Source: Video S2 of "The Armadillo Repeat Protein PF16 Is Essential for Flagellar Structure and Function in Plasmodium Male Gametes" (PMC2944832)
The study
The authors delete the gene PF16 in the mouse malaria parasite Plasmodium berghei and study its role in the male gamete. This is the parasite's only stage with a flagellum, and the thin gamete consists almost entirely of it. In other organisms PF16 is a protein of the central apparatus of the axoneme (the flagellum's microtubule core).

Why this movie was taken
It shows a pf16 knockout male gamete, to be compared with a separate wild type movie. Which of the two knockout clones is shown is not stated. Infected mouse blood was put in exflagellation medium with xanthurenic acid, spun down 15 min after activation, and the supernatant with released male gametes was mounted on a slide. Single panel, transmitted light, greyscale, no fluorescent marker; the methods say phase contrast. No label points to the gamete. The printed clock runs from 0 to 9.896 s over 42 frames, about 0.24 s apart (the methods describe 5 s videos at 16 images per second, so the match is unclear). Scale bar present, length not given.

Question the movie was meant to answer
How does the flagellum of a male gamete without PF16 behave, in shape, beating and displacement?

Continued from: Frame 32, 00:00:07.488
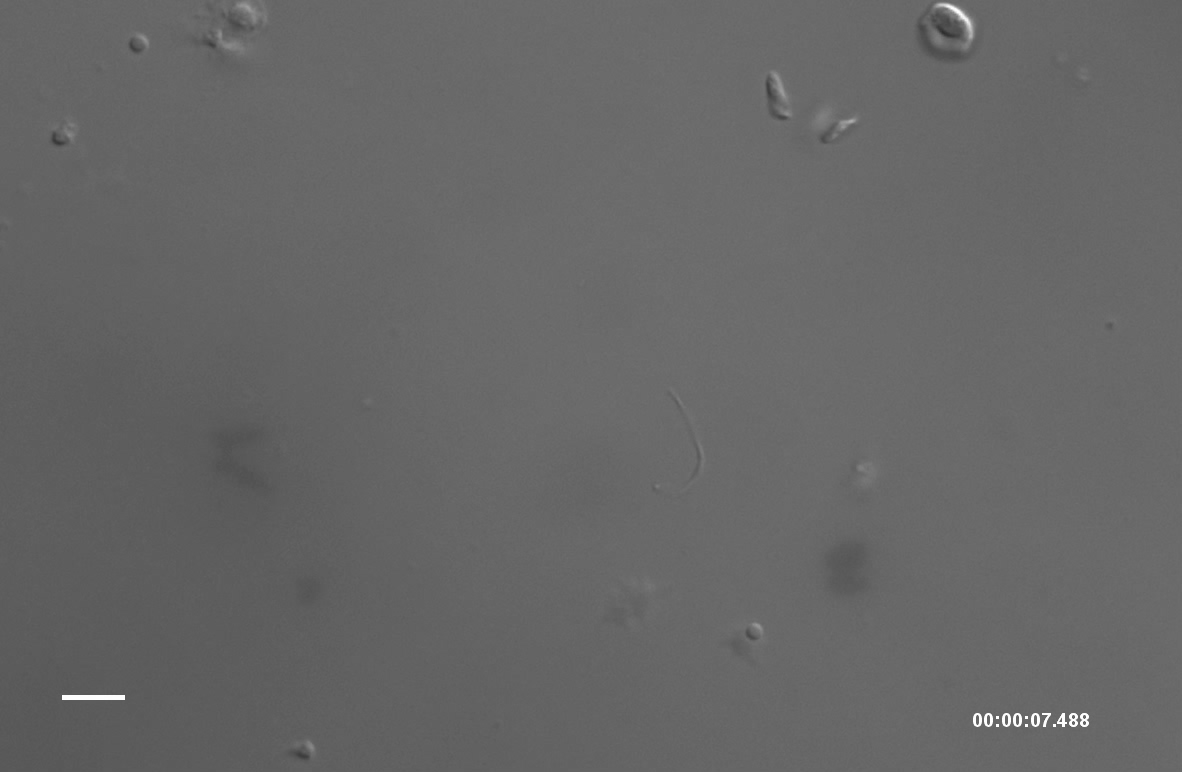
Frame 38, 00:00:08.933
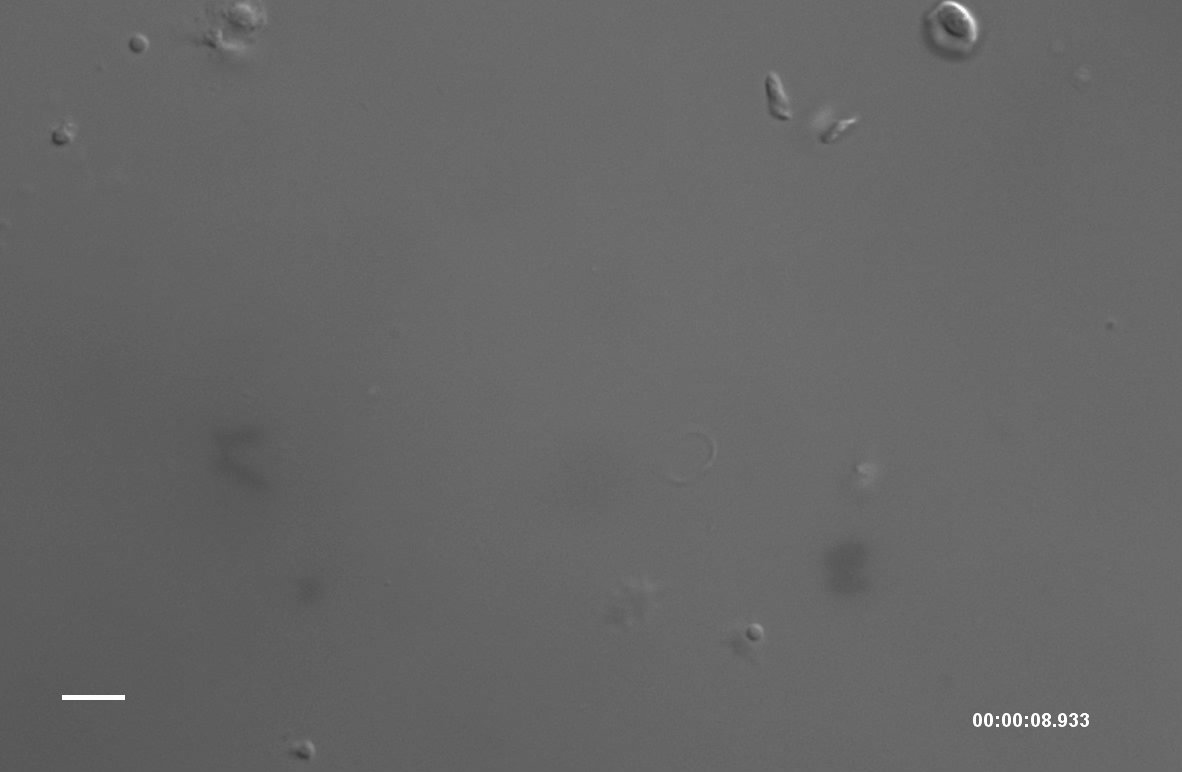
The knockout gamete coils almost into a ring, so its axoneme probably still bends strongly without PF16 nearly nine seconds into the recording. Its straightened upper half first curves again, and by 7.970 s the J has become a broad C, which persists with small changes until 8.451 s. The main change then takes about half a second. The upper limb folds inward and a sharper corner forms on the convex side by 8.693 s, then the flagellum rounds into a faint loop less than one scale bar across by 8.933 s.

The traceable length around the loop is close to that of the earlier J, which favours dynein-driven bending over foreshortening alone, although the faintness suggests some tilt in depth. Curvature now involves most of the visible flagellum, unlike the local bend at 7.488 s.

No reverse bend or clear travelling wave appears. The convex side shifts outward by about a fifth of the scale bar, so even this strong coiling produces no evident swimming.

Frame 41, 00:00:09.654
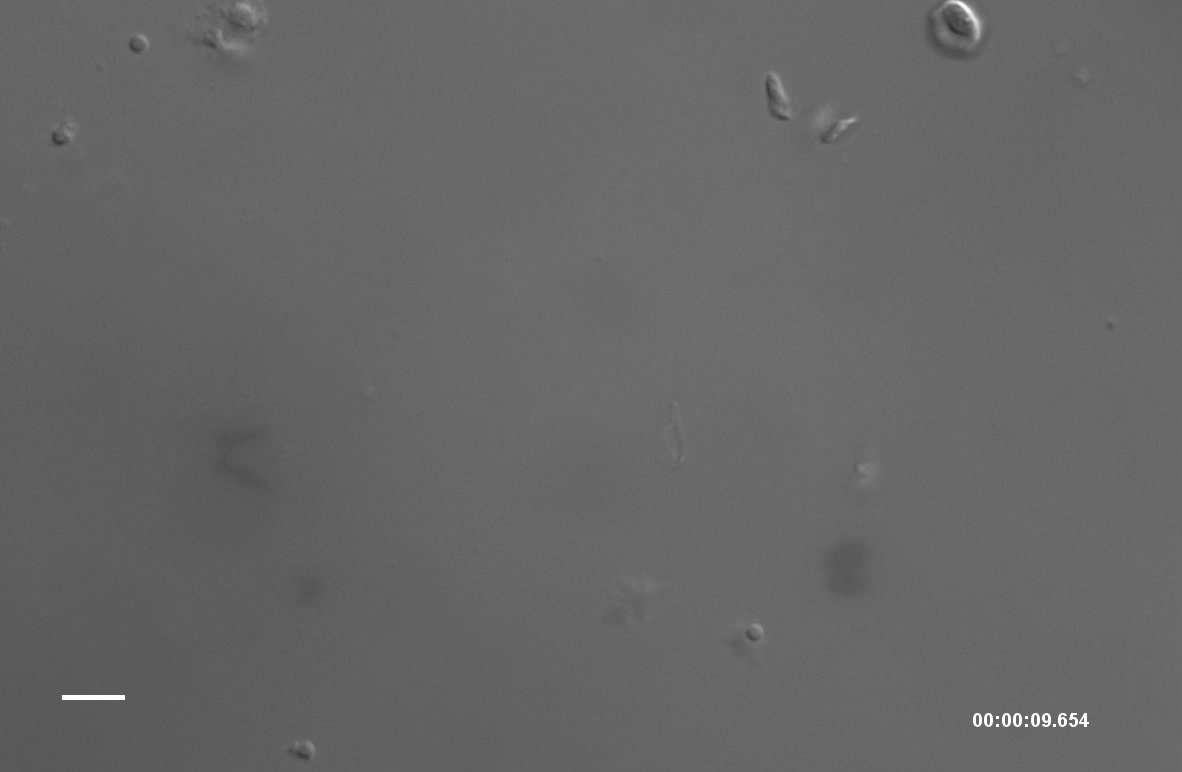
The knockout gamete does not stay coiled: its flagellum changes shape in every view without PF16, and both bending and turning in depth seem to contribute. By 9.175 s the open ring has narrowed to a slanted, hairpin-like curve about as long as the ring was wide, as a coil tipping nearly edge-on would appear. By 9.415 s it is an open U with a bright dot at one tip, probably where that end rises steeply through the focal plane. The limb with the dot flares slightly outward near its tip, a weak curve opposite to the main bend that the coil did not show. Tipping a flat coil back would not produce that, so the axoneme has probably also changed curvature, through dynein sliding or elastic recoil.

By 9.654 s two faint limbs lie close together and converge at one end, forming a narrow loop only about a tenth longer than the ring was wide. This view alone could be the curve tilted again.

The weak outward flare is not followed from one view to the next, and no travelling wave can be seen. The gamete's middle shifts about half a scale bar, partly because its shape changes, so repeated reshaping still does not become evident swimming.

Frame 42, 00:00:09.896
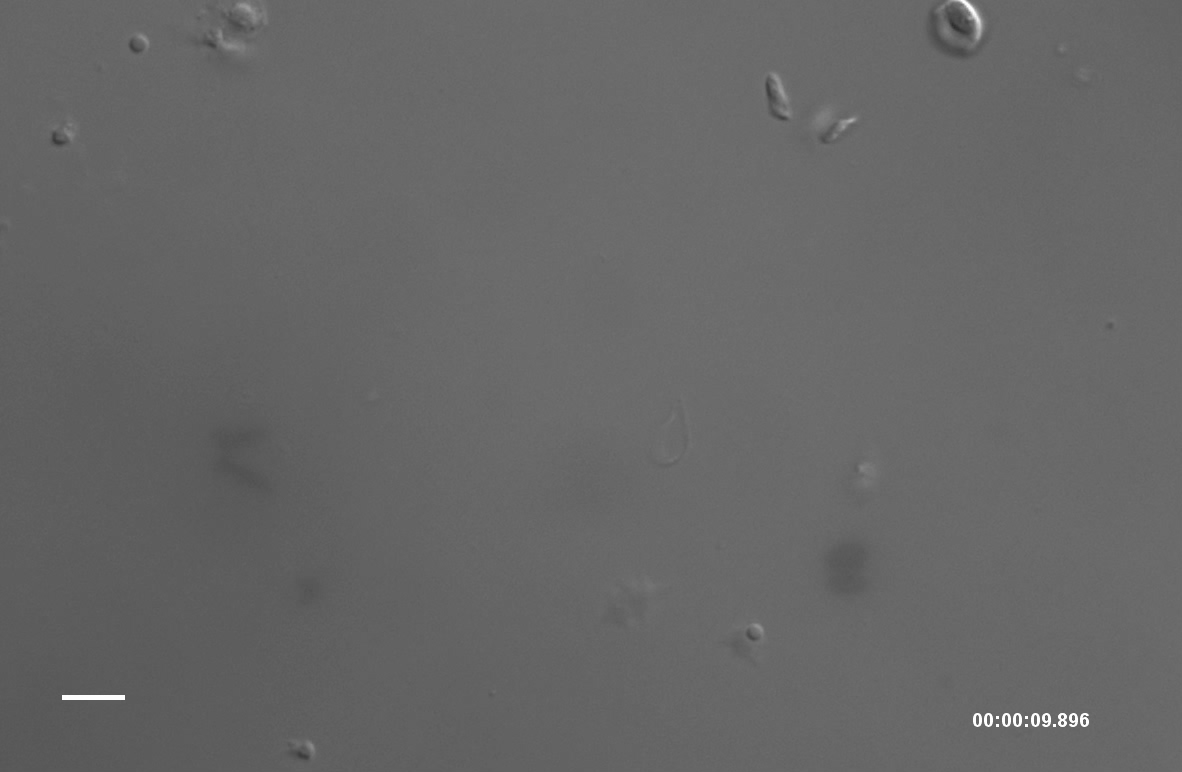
The knockout gamete ends the recording still bent to one side, its flagellum rounding into a teardrop within 0.242 s. The bend now lies clearly at the lower end, where the two limbs join in a smooth curve. Above it they converge, and one limb runs on as a short, straight tip. The convergence I described at 9.654 s was therefore probably limbs approaching or crossing, not the bend itself. The loop is now about half a scale bar wide and its height has barely changed, so it may be opening through dynein sliding or elastic recoil, or rolling more nearly face-on.

The gamete again stays almost in place. Over nearly ten seconds the flagellum without PF16 bends repeatedly, with brief reverse curves but no bend that can be followed from end to end and no sustained swimming. This fits dyneins that still generate force but are poorly coordinated, probably because the central apparatus is defective, which this movie cannot show. Sparse sampling leaves beat frequency unknown, and the wild type movie is needed for comparison.

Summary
The *P. berghei* male gamete is essentially an axoneme and nucleus within one membrane. Normally, ATP-driven dyneins slide its doublets, and the central apparatus is thought to help organise sliding into travelling bends. This PF16 knockout gamete keeps reshaping for nearly ten seconds without evident swimming. Its hook opens early, then closes at 2.411 s and curls into a near-closed loop at 2.652 s. Between about 3.1 and 4.1 s its flagellum alternates between S-like and C-like shapes, with clear reverse curvature at 3.374, 3.856 and 4.097 s. One-sided curves then dominate: a J at 4.817 s, a sharp bend at 6.524–6.765 s, a faint open ring at 8.933 s and a teardrop at 9.896 s, with only a weak outward flare of one tip at 9.415 s. Part of the reshaping probably occurs in depth, though some gaps only reflect contrast that varies with direction. Large shape changes at similar visible length suggest active dyneins, although rolling, recoil and Brownian motion probably contribute. Incomplete coordination without PF16 is an inference, since the central pair is not visible.

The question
The movie answers partly. Shape is clearest: the knockout flagellum is mostly curved one way (2.652, 5.558, 6.524 and 9.896 s), with brief reverse bends (3.374, 3.856 and 4.097 s). Displacement is clear: the middle of the visible flagellum ends about half a scale bar from its start, slightly less than a freely drifting blood cell moves (0.6), and is never more than about 0.9 away. In the paper's wild-type movie, by contrast, a gamete often shows two or three alternating bends, travels several flagellum lengths and leaves the field within about 7.5 s. Temporary attachment of the knockout cannot be excluded. Beating is less certain. Bending probably persists, and curvature may shift along the flagellum at 4.097–4.817 s, but no complete wave can be followed, and at about four images per second a fast beat is undersampled. Normal gametes also have slow-beating and immotile states (PMC4150949), so one gamete per genotype cannot establish PF16's effect.

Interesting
1. Same-handed curvature keeps returning after reverse bends, whereas the wild-type gamete regularly curves both ways. Dyneins on one side may dominate, or the axoneme may have intrinsic curvature. Confidence is moderate for the pattern but low for the cause, since rolling changes apparent handedness. High-speed three-dimensional tracking, with and without ATP depletion, could separate these explanations.

2. Parts of the flagellum repeatedly fade (2.170, 4.337 and 7.247 s) while nearby cells stay sharp. Bending may be three-dimensional, perhaps because the axoneme twists. I am fairly sure of some motion in depth, less so where the fading stretch lies along the weak-contrast direction (2.893 s), and unsure whether it is active. Multifocal or holographic imaging of knockout and wild type gametes would test this.

3. Small dots appear on the flagellum (2.170, 3.856, 6.283 and 7.488 s), but no nucleus can be identified. They could be steep focal crossings, the nucleus or local axonemal defects. Crossings seem likeliest, with low to moderate confidence, because the gamete nucleus is described as tightly coiled around the axoneme rather than as a compact bead (PMC10719364). Live DNA staining, followed by electron microscopy of the same gametes, could distinguish them.

